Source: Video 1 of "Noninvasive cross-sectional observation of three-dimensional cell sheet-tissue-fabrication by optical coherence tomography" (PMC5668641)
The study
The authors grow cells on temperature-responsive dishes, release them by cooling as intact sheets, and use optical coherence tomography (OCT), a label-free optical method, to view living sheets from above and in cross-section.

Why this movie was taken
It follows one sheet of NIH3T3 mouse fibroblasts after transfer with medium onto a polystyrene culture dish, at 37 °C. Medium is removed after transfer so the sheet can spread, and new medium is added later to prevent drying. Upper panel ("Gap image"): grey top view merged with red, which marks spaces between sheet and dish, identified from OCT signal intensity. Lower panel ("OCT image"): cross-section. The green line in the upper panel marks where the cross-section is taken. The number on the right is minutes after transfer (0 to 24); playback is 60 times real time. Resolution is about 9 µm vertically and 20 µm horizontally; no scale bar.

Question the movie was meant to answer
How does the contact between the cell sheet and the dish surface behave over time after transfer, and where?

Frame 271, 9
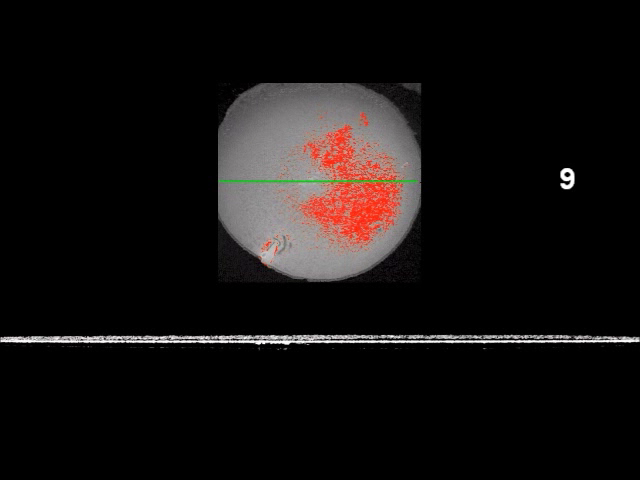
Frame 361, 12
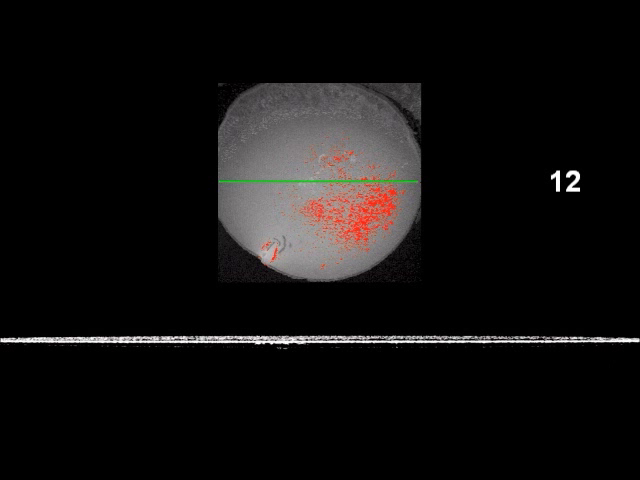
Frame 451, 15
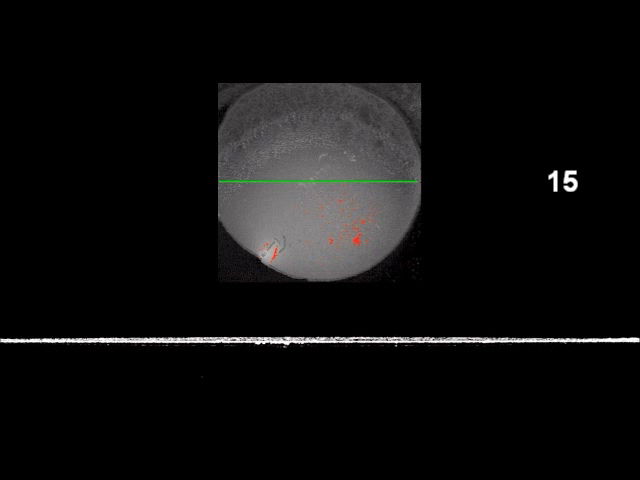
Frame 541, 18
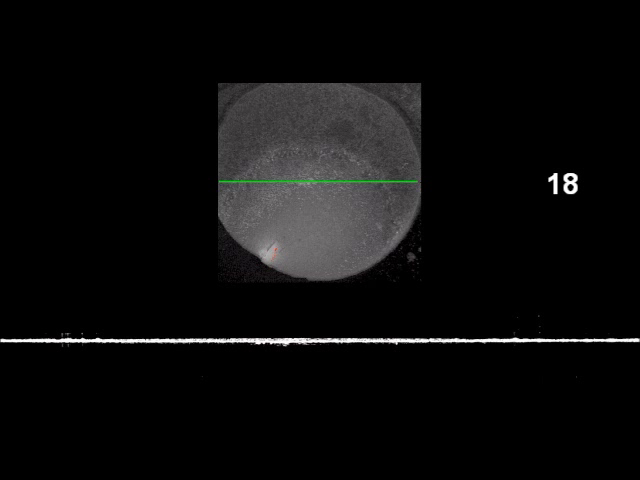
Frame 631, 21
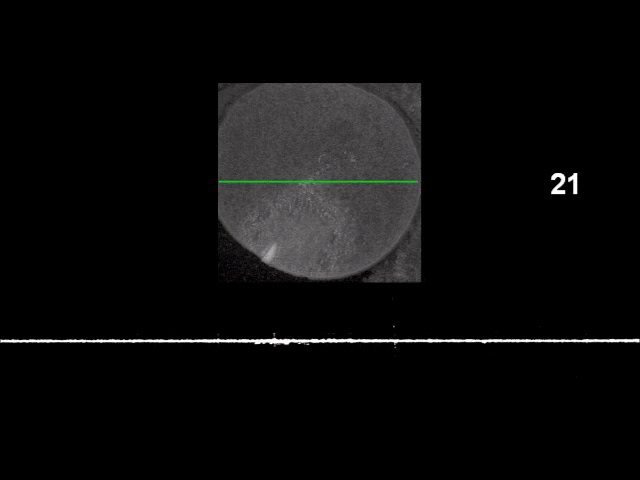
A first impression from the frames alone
Dark tissue patches coincide with where the gap lingers or reappears, but one similar patch shows no such gap. Seen: the isolated gap spot of 7 to 9 min coincides with the smaller of two neighbouring dark patches that are distinct at 24 min. The larger patch coincides, allowing for the rewetting shift, with the tip of the far gap lobe, which stays nearly fixed from about 8 to 11 min; the notes missed this second match. A third dark patch, toward the fold on the broad-rim side, is visible by 20 min and clear at 24, yet no clear gap signal sits there between about 3 and 22 min. Inference: weak scattering alone may not be enough to be classified as a gap. Thin or cell-poor tissue may instead lack matrix, wrinkle or hold fluid, so the composition of the sheet may help set where contact comes late. Uneven illumination could also explain the exception.

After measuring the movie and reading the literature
Darker tissue spots often lose their gap later
In one cell sheet settling onto a dish, places still marked as not touching late on tended to be spots where the tissue later looked darker, but whether those spots truly touch later, or are only labelled that way, could not be decided.

The deciding test is missing: no depth scan passes through the dark patches, so the movie cannot show whether a second reflector lies beneath them. What follows concerns one fibroblast sheet.

As the sheet settles, liquid retreats and uncovers tissue of uneven brightness. The reader saw two dark patches where the red gap label lingered or returned, and a third without it. That is correct. Three of four large dark patches (one the reader missed) lose red later than their surroundings; the third does not, though its surroundings also cleared early. Taken singly, only one of six dark patches beats matched random places. The small patch rises from no red at 4-6 min to about 60-80% at 9 min, with a clear ring.

The stronger evidence is sheet-wide. The fine pattern of late gap loss follows that of dark tissue: z=6.2 at the best shift, 3.9 at the independently measured shift, and it persists without the large patches. It is missing in mirrored controls and before 6 min. Held-out testing is clear in the upper half (0 of 216 shuffles as large) but not significant in the lower (17 of 217). At strict registration the effect is modest and reverses at 12 min. A 2 px offset is only partly explained by small edge movement.

Cause is open. Gaps are defined by signal intensity, so faint tissue might be mislabelled. On the single section line, red marks a discrete dark band over the dish beneath visible tissue, and later-dark tissue goes with red even when the tissue signal is held fixed at 6, 8 and 9 min. Against a real gap: the link is within chance at 10, 11 and 12 min; it is strongest sheet-wide at 12-15 min, when the section shows no clear band; grey against band intensity passes at one of four minutes; and tissue over red is 10-20% fainter. I judge a mixture most likely. That dark means thin or cell-poor is inferred, and matrix, wrinkles and causal order are untested.

Reappearance is not special to dark patches; most is on the gap rim. Video 2, the one other testable movie, has the same sign very strongly, but from the start, so probably through lumps bridging two layers.

The source paper, with all four figures viewed, reports only that spaces vanish; Fig. 1 appears to show another sheet. Two related papers opened give similar closure times without links to local tissue. Left as new is the local association, not its cause.

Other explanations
1) Mostly label bias: spaces are defined by OCT intensity. For: fainter tissue above red; strongest link at 12-15 min with no resolved band. Against: discrete band and partial correlations at 6-9 min; small patch not red at 4-6 min, third not red after 2. 28%.
2) Mostly real late contact at thin or matrix-poor tissue. For: band, thicker stack. Against: 10-14 min section results; third patch; no scan through patches. 12%.
3) Chance. For: 5 of 6 patches not significant singly; lower half not significant when held out; modest effect at strict registration. Against: z 3.9-6.2 sheet-wide, persists without the large patches, controls lack it. 5%.
4) Reverse cause: places where fluid stayed late are left dark. For: same places; darkness visible only after. Against: third patch dark without late gap. Not excluded; order is unknowable because the film hides the tissue earlier. Contained in the above.
5) Uneven illumination/film glare. It hides patches until the drying front passes and explains the third patch's late visibility, but slow shading was normalised out, so it does not explain a fine-scale match.

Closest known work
Nearest opened: PMC5668641 (source, read in full): same movie, overall gap closure; left as new: a link between where gaps linger and later tissue brightness.
PMC5343287 (opened, passages): OCT of cardiac sheets, many spaces after transfer, hardly any at 30 min or after centrifugation; no spot-by-spot tissue link in the passages read.
PMC4596823 (opened, passages): histology of MSC sheets on heart, gap at 15 min and adhesion at 30; compares basal and apical sides and proposes matrix proteins, not spots within a sheet.
Not opened (search openings only): PMC4859842, PMC7289836, PMC7875968. The search covers open PubMed Central titles and abstracts only.

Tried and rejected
Reappearance as a mark of dark patches: rejected, mean resurgence in the four large patches is ordinary (16% of shifts as high; sheet-wide resurgence against darkness z=2.3). Third patch as strong counterexample: weakened, its ring has no late gap either. Tissue drift as the cause of the 2 px offset: 0 from 13 to 22 min, small and inconsistent at edges from 9 to 22. Section layer strength at 24 min against grey: inconclusive. Section tests in checks and Video 2 test in a check crashed and were redone (25, 35). Video compression and overlay alignment not separately tested.

